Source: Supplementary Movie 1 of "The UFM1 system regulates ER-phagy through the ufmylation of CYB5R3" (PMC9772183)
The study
The authors look for proteins on the endoplasmic reticulum that become covalently attached to UFM1, and test what this attachment does to CYB5R3, a reductase that binds the cofactor FAD, using biochemistry, structural methods, cultured cells and mice.

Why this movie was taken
It is part of the structural description of the enzyme. There are no cells: purified recombinant human CYB5R3 lacking its membrane anchor (CYB5R3ΔN26, made in E. coli, not modified by UFM1) lies on mica in buffer (pH 7.0, about 23 °C) and is scanned by high-speed atomic force microscopy in tapping mode. Earlier crystal structures show an FAD domain and an NADH domain. Colour reports height, not fluorescence: dark is low, bright is high (range 0–4 nm). Single panel, 60 nm × 60 nm, 100 × 100 pixels, 5 frames per second, 139 frames (about 28 s). Molecules can change orientation on the mica.

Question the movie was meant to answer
What shape does a single CYB5R3 molecule have in solution, and does that shape stay the same or vary over time?

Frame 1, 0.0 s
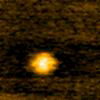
CYB5R3 is a two-domain flavoenzyme: the NADH domain binds NADH, which passes a hydride to the FAD held in the FAD domain, and the electrons then leave one at a time, classically to cytochrome b5. The active site lies where the domains meet, so their relative position matters for bringing nicotinamide and flavin together. In cells an N-terminal anchor holds the enzyme on membranes such as the ER. Here that anchor and UFM1 are absent, and no substrate is mentioned, so any motion would probably be thermal rather than driven by turnover. The experiment asks whether the two domains stay packed as one body or move apart and back, at five looks per second.

At the start, a single enzyme molecule sits on the mica as a compact particle, with one continuous summit near the top of the 4 nm height range and lower shoulders on either side. No cleft separates two lobes, which fits domains packed together, but a two-lobed molecule standing on end or seen along its long axis could look the same. The footprint, roughly 14–18 nm, exceeds what a protein of about 30 kDa should occupy, probably because the tip broadens it, which could also hide a narrow groove. One frame cannot show whether this shape is stable.

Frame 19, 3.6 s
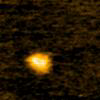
The enzyme stays on the mica as a single body, and its top surface rearranges without the domains clearly parting. The compact summit gives way within the first second to an oblique ridge, which at 1.0 s shows two high points about 4 nm apart with a faint dip between them. These could be the FAD and NADH domains seen side by side, but the dip comes and goes over the next scans. The outline then lengthens, from about 17 by 14 nm at the start to roughly 19–20 by 13 nm between 2.0 and 2.8 s. By 3.0 s one side stands highest, with a broad lower shoulder beside it, and by 3.6 s the particle is shorter and wedge-shaped with one short ridge.

The molecule is probably rocking or rolling on its surface contacts, exposing different faces to the tip; slight shifts between the domains could look similar. Its long axis keeps nearly the same direction, so it does not visibly turn in the plane. Domain motions in many enzymes take microseconds to milliseconds, so each 0.2 s scan would blur them, and only slower or surface-trapped states would show. So far the contour varies modestly, with no lasting open form.

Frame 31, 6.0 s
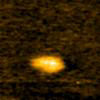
CYB5R3 remains one continuous body but takes its longest form so far at the end of this interval, showing that its apparent shape varies. Until about 5.6 s it stays compact, and the same end of its top stands highest in nearly every scan: the summit is an oblique ridge at 4.0 s, shrinks to one off-centre peak above a broad lower shoulder by 4.4 s, and at 4.6 s resolves into two high points about 5 nm apart, which may be the FAD and NADH domains. They merge again by the next scan. By 6.0 s the molecule measures roughly 21 by 11 nm, against about 17 by 13 nm at 3.6 s, with a low tapered end and a higher, wider one.

The FAD and NADH domains may now lie side by side, either because the whole enzyme has rolled onto its long side or because the domains have shifted apart. No cleft separates them, so rolling is the simpler of these. The molecule also moves about 5 nm after 4.8 s, and the scan at 5.8 s is broken along the scan lines. The long form lies nearly along those lines, so movement during the scan could account for part of its length. Whether the long form lasts is not yet known.

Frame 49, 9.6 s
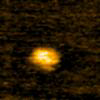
CYB5R3 does not hold the long form. It shortens and returns to an oblique two-peaked or one-sided top, still without splitting into separate lobes. At 6.6 s one end of an oblique ridge is higher. At 6.8 s two high points of nearly equal height lie 4–5 nm apart across a shallow saddle, and by 7.2 s the opposite end is higher. That end then stays highest until about 8.2 s; at 8.4 s a single small peak appears at the first end, and at 9.0 s a high ridge spans both.

The return of this paired relief along a similar line strengthens the idea that the peaks are the FAD and NADH domains, though height alone cannot say which is which. The change of high end fits a rigid enzyme rocking like a seesaw on the mica, but hinging between the domains could produce it too.

By 9.6 s the molecule is rounder, about 17 by 14 nm, and has shifted about 5 nm since 9.0 s. Its low ledge probably reflects movement during the scan rather than a domain swinging out.

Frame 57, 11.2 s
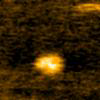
CYB5R3 settles into a compact state for over a second, keeping one rounded body of roughly 16–18 by 13 nm with no return of the long form. The low ledge is gone by 9.8 s, supporting the view that it came from movement during the scan rather than from a domain swinging out.

From 10.2 s the molecule carries an oblique ridge whose direction barely changes, so it probably holds one set of contacts with the mica and turns little in the plane. Height still shifts along this ridge: one end is higher at 10.2 and 10.6 s, while at 11.2 s the other is, with two high points joined by a shallow saddle. Slight rocking or small domain shifts would explain this, but the change is close to frame-to-frame variation, so it is not evidence of opening.

At 11.2 s a low streak along the scan lines appears at the edge of the field, possibly a second, loosely held molecule caught briefly by the tip.

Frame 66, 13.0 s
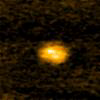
CYB5R3 shows its clearest pair of peaks so far at 11.4 s, then stays compact and undivided, about 17–18 by 13–14 nm. At 11.4 s two high points of nearly equal height lie about 6 nm apart across a shallow saddle, along the same oblique line as earlier pairs, so the FAD and NADH domains probably lie side by side with the enzyme resting nearly level. The pair is gone by 11.6 s, when the summit lies at one end; it spreads into a low plateau at 12.0 s and gathers into a single peak by 12.4 s. By 12.8 and 13.0 s a high peak sits beside a lower high area. From 11.6 s the high ground stays on one half of the molecule. Packed domains rocking on the mica explain this most simply; small shifts between the domains could too, but no cleft appears. The tapered outline at 11.8 s is gone by the next scan, so it is not a lasting conformation.

Between 12.8 and 13.0 s the molecule is displaced about 8 nm, yet its size and the direction of its relief are nearly unchanged. It may have slid or hopped without turning, or the scanned field may have shifted; bare mica offers no landmark to decide. Either way, this displacement is no sign of the domains opening. The edge streak is absent by 11.6 s, consistent with a transient visitor or a scanning disturbance.

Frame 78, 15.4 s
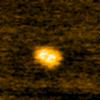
CYB5R3 stays compact, but by 15.4 s its top again shows a clear pair of peaks, about as distinct as at 11.4 s. Two high points of nearly equal height lie about 5 nm apart across a shallow saddle, inside a body still about 18 by 14 nm and along a similar oblique line. The outline has not lengthened, so the FAD and NADH domains, if these are the peaks, probably sit side by side and packed, with the enzyme resting level enough for the tip to touch both. A narrow gap opening between them could look similar, but the saddle stays high above the mica.

Before this, the high ground stays on one half until 13.6 s, as it has for about two seconds, and then begins to change ends: it is at the opposite end at 14.2 s, back toward the first side at 14.6 s and out at the opposite edge at 15.0 s. This continues the seesaw pattern and fits rocking, with hinging still possible. The sharp line at 13.8 s runs along the scan direction, so it is probably a brief jolt between tip and molecule rather than a conformation. One scan cannot show whether the paired form is stable.

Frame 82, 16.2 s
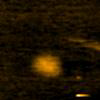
CYB5R3 does not hold the paired form but returns to it within 0.6 s, suggesting a recurring view of two packed domains. At 15.6 s the height gathers toward one edge, at 15.8 s the top is one continuous oblique ridge, and at 16.0 s two high points again lie about 5 nm apart with a high saddle between them. Because spacing and direction are similar to those at 15.4 s, these are probably the same FAD and NADH domains, seen more or less distinctly as the enzyme rocks. Slight hinging remains possible.

By 16.2 s the relief is faint, but the mica darkens too, just as a very high streak enters the scan, so this is probably a rescaled display rather than the enzyme flattening. The body remains undivided, about 17 by 14 nm, and has moved roughly 5 nm in small steps since 15.4 s, by sliding or drift. Streaks near the field's edge at 16.0 and 16.2 s may be a second, loosely held molecule, or tip disturbance.

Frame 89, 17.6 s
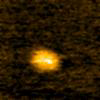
CYB5R3 stays one compact body, about 17–18 by 13–14 nm, while height keeps moving across its top. Its relief is back to full height by 16.4 s, supporting the view that the faint scan at 16.2 s was a display change rather than flattening. The summit becomes a short ridge by 16.6 s, lies near one edge above a broad lower shoulder at 17.2 s, and returns as an off-centre peak at 17.6 s. The clear pair of peaks seen at 16.0 s does not persist, which again fits packed domains rocking on the mica, with small hinging still possible.

Low, broken streaks cross the bare mica at 16.4 and 16.6 s and vanish there by 16.8 s, with fainter ones near different edges through 17.4 s. They are probably a loosely held second molecule moving between scan lines, though tip disturbance could contribute. CYB5R3 neither joins it nor visibly changes form as it passes, so there is no sign of lasting pairing.

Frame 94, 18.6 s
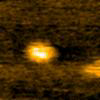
CYB5R3 remains one packed body, about 17–18 by 13–14 nm, and its paired peaks return at 18.0 s. The summit lies off-centre toward one side at 17.8 s. At 18.0 s two high points of nearly equal height stand about 5 nm apart with a high saddle between them, a spacing and direction close to earlier pairs, so they are probably the same FAD and NADH domains. The pair does not last: the height concentrates toward the opposite end at 18.2 and 18.4 s, and by 18.6 s it forms one bent high area with no measurable dip. Rocking of packed domains would merge and separate the peaks in this way; small hinging remains possible.

A second body enters at the field's edge at 18.2 s and is still there at 18.6 s, strengthening the idea of a second molecule, though its identity is unknown. Between 18.4 and 18.6 s CYB5R3 moves about 4 nm and the gap between them widens from about 15 to 17 nm, so a uniform field shift cannot explain everything: at least one body slides or hops, or changes its outline. They stay separate, with no sign of pairing.

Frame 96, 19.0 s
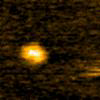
CYB5R3 shows little lasting relief here and then gathers to a single summit, without its body opening. At 18.8 s its top is an oblique ridge with only a faint dip, close to the roughness of the bare mica, so it does not count as a resolved pair of domains. By 19.0 s the height gathers into one short central peak with a lower shoulder on one side, inside a compact outline of about 16–17 by 13 nm. Rocking of packed domains on the mica remains the simplest explanation, although a small hinge movement that brings the domains closer would look much the same.

The second body stays solid at 18.8 s but breaks into separate streaks by 19.0 s, as expected if it is held loosely and moves between scan lines. CYB5R3 is scanned intact at the same time, so it is probably held more firmly. It shifts about 4 nm in two small steps, by sliding or drift, and the two bodies remain apart.

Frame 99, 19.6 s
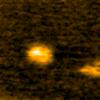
CYB5R3 briefly takes a narrower, two-peaked form and then returns to a broader, one-sided one. At 19.2 s its single summit resolves into two high points 4–5 nm apart. At 19.4 s both remain, now about 5 nm apart, while the body measures roughly 18 by 11 nm: as slender in proportion as the form at 6.0 s, but no longer than usual. By 19.6 s it is about 16–17 by 13 nm, with one off-centre peak above a broad shoulder. The spacing and direction match earlier pairs and the saddle stays high, so the FAD and NADH domains probably remain packed while the enzyme rolls slightly and back. Because the outline narrows without lengthening, this is weak evidence for the domains moving apart, and the higher mica signal at 19.4 s may simply hide the low edges.

The second body becomes more continuous, so it is probably held more steadily. Between 19.4 and 19.6 s both bodies shift about 4 nm the same way, which suggests field drift rather than sliding.

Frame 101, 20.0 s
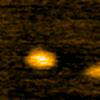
CYB5R3 remains one packed body while its highest part moves from one edge to near the middle, continuing the shift in height without a lasting open form. The off-centre peak of 19.6 s becomes a short, high ridge along the same edge at 19.8 s, above a lower shoulder that narrows on the opposite side. By 20.0 s the summit is near the centre and the body measures about 18–19 by 13 nm, slightly longer than before but wider than the form at 19.4 s. The enzyme is probably tilting back toward level on its mica contacts; a small domain shift remains possible. The fine stripes on the summit at 20.0 s follow the scan lines, so they probably do not resolve the FAD and NADH domains.

Both bodies move roughly 3–4 nm the same way by 19.8 s, again suggesting field drift. The second body then stays nearly in place and becomes smoother, consistent with steadier attachment, and CYB5R3 remains separate from it.

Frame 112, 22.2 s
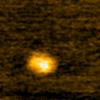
CYB5R3 stays one compact body for another two seconds, about 17–18 by 13 nm, and shifts its high side once, then keeps it. The summit is an irregular oblique ridge at 20.4 s and still leans to the same side at 20.6 s. By 20.8 s one off-centre peak stands on the opposite half, above a wide lower shoulder, and the high ground remains on that half through 22.2 s, drawn in toward the middle between 21.4 and 21.8 s and farther out again at 22.0 and 22.2 s. Holding the same side for over a second suggests the enzyme has settled into one tilted pose on the mica with only small wobble; a small hinge between the FAD and NADH domains would look much the same.

The second body is solid until 20.6 s, a thin streak at 20.8 s and absent by 21.0 s, so its steadier attachment was temporary. It probably detached or slid out of the field. CYB5R3 remains, shifting only a few nanometres, and looks no different in outline without it, so the neighbour was not maintaining its compact form.

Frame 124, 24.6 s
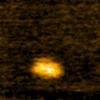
CYB5R3 stays one packed body and keeps changing how its height is spread, but the one scan that seems to divide it is probably not an opening. The summit spreads from an off-centre peak into a central ridge by 22.6 s and a broader one by 23.0 s. At 23.2 s the molecule looks drawn out along the scan lines, and at 23.4 s it looks like two stacked halves, notched on both sides and offset by about 2 nm. The break runs straight along the scan lines, so the whole enzyme probably slipped sideways on the mica partway through the scan. A real shift between the FAD and NADH domains would look similar, but the very next scan, at 23.6 s, shows one continuous body with a single off-centre peak.

A brief pointed edge at 23.8 s is gone by 24.0 s, and the top flattens within a rounder outline at 24.2 s. At 24.4 s a sharp peak stands about 5 nm from a lower high point, again probably the two domains, and by 24.6 s they merge into an oblique ridge, higher at one end, on a body of about 19 by 13 nm. This fits continued rocking among related poses, with small hinging still possible. The second body has not returned.

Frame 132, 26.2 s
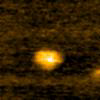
CYB5R3 keeps its high ground on the same half throughout this interval, and it stays a single packed body. From 24.6 to 25.4 s the same end of the top stands highest in most scans. At 24.8 s this end is a sharp peak about 5 nm from a broader, slightly lower high area, again probably the FAD and NADH domains side by side. The peak moves nearer the centre by 25.6 s in a narrower oval of about 17 by 11 nm. By 26.0 s the body is rounder, about 16–18 by 14 nm, and at 26.2 s the peak stands farther out again on the side it never left. An enzyme held in one tilted pose for well over a second, with small wobble, explains this most simply; small hinging remains possible. The points at 25.2 and 25.4 s and the summit line at 26.0 s follow the scan lines, so they are probably not structure.

A second body reappears at the field's edge by 26.0 s; whether it is the earlier visitor is unknown. Both bodies then shift about 5 nm the same way, suggesting field drift.

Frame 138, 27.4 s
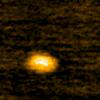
CYB5R3 stays one packed body and returns to a central ridge after its outline briefly broadens. At 26.4 s the molecule is rounder, about 18 by 16 nm, with its height gathered toward one side. By 26.6 s one edge tapers, and by 26.8 s the outline is rounded again. The top shows two adjoining high areas at 27.0 s and an oblique ridge from 27.2 s, ending as a compact oval of about 19 by 13 nm. Packed FAD and NADH domains probably rock between related poses, with small hinging still possible; the narrow groove at 27.2 s nearly follows the scan lines and is gone in the next scan.

The second body thins at 26.4 s and is gone by 26.6 s, again consistent with loose attachment. CYB5R3 shifts about 6 nm between the last two scans, by sliding or drift. Across the recording its apparent shape varies without a lasting open form, but these heights cannot separate whole-molecule rocking from domain motion.

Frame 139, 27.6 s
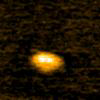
CYB5R3 ends the recording as one undivided body, and its top changes only slightly in this last scan. The central oblique ridge of 27.4 s becomes a straighter one nearer one long edge, with two high points about 4 nm apart and a lower shoulder that narrows on the opposite side. These may again be the FAD and NADH domains, but the dip between the points is barely above the roughness of the bare mica and the ridge runs along the scan lines, so this does not count as a resolved pair.

The outline stays about 20 by 13 nm, so the enzyme has probably tilted slightly on its mica contacts rather than opened; a small hinge movement could look similar. It also shifts about 3 nm, by sliding or drift. The second body has not returned. One more scan leaves the picture unchanged: a packed enzyme with variable relief, and no way to separate rocking from domain motion.

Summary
CYB5R3 passes electrons from NADH to FAD at the interface between its two domains, so how they pack affects catalysis. Here one unmodified, anchor-free molecule is watched with no substrate mentioned, so its motion is probably thermal, with some push from the tip, which can disturb weakly held molecules in this kind of imaging [PMC7496922]. It starts as a compact particle with one summit (0.0 s) and remains one undivided body, mostly 16–19 by 13–14 nm including tip broadening. Its top keeps changing: a single off-centre peak (22.2 s), an oblique ridge, or two high points about 4–6 nm apart (4.6, 6.8, 11.4, 15.4, 16.0, 18.0, 19.4 and 24.8 s), probably the FAD and NADH domains. The peaks nearly always lie along the same oblique line, so the enzyme hardly turns in the plane. The high end changes over time: one end stands highest in about four of five scans until roughly 14 s, then neither for some seconds, and the opposite end in most scans from about 21 to 26.6 s. The body is longest at 6.0 s, with milder lengthening at 2.0–2.8 s. The two-halved scan at 23.4 s probably records a sideways slip. A second body of unknown identity visits the field's edge between about 18.2 and 21 s and again near 26 s, without joining it. Packed domains rocking on mica explain this most simply.

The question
The movie answers partly. A single CYB5R3 molecule appears as a compact, rounded to oval body, sometimes with two adjoining high points (11.4, 15.4, 16.0 and 18.0 s), which fits the two crystallographic domains lying side by side. Its apparent shape varies between compact (0.0, 22.2 s), paired and, once, clearly elongated forms (6.0 s), and similar reliefs return. No lasting open form or deep cleft appears. Whether the enzyme's conformation varies remains unclear, because rocking on the mica and hinging between domains would give the same height changes. Crystal structures of the oxidized and reduced porcine enzyme differ by local changes in both domains [PMC8745658], which could be too small to recognise here. Tip broadening, 0.2 s scans, heights that seem scaled separately in each scan and having only one molecule also limit the answer.

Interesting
The two high points return at a similar spacing and direction but rarely last beyond one scan (19.2–19.4 s is an exception). This could mean that the enzyme revisits a few surface-held poses with its domains packed. Confidence is moderate, because an asymmetric tip could also favour one direction. Simulated AFM images of the rigid crystal structure in many orientations, compared with a mutant whose domains are crosslinked, would test rocking against hinging.

The preferred high end changes partway through, around 14 s, after staying on one side for seconds at a time (2.8–5.8 s before, 24.4–26.6 s after). Apart from this slow change, one scan hardly predicts the next, so the faster motion is either quicker than 0.2 s or measurement noise. The enzyme may have settled onto new mica contacts, or the domains may have taken a slightly different arrangement. Confidence in the change is moderate, in its cause low. Longer recordings of many molecules, with a repeat on a different surface, would show whether two poses exist.

The longest form appears in one scan (6.0 s), just after a scan broken along its lines. It could be the molecule rolled onto its side, movement during scanning, or a short-lived domain separation. Confidence in separation is low. Single-molecule FRET between labelled domains, away from mica, with and without FAD or NADH, would distinguish them.

The second body comes within about 20 nm without pairing, and CYB5R3 looks the same with or without it. If it is another CYB5R3, self-association may be weak when the anchor is missing. Confidence is low, because its identity is unknown. Mass photometry across concentrations, and full-length enzyme in nanodiscs, would test this.

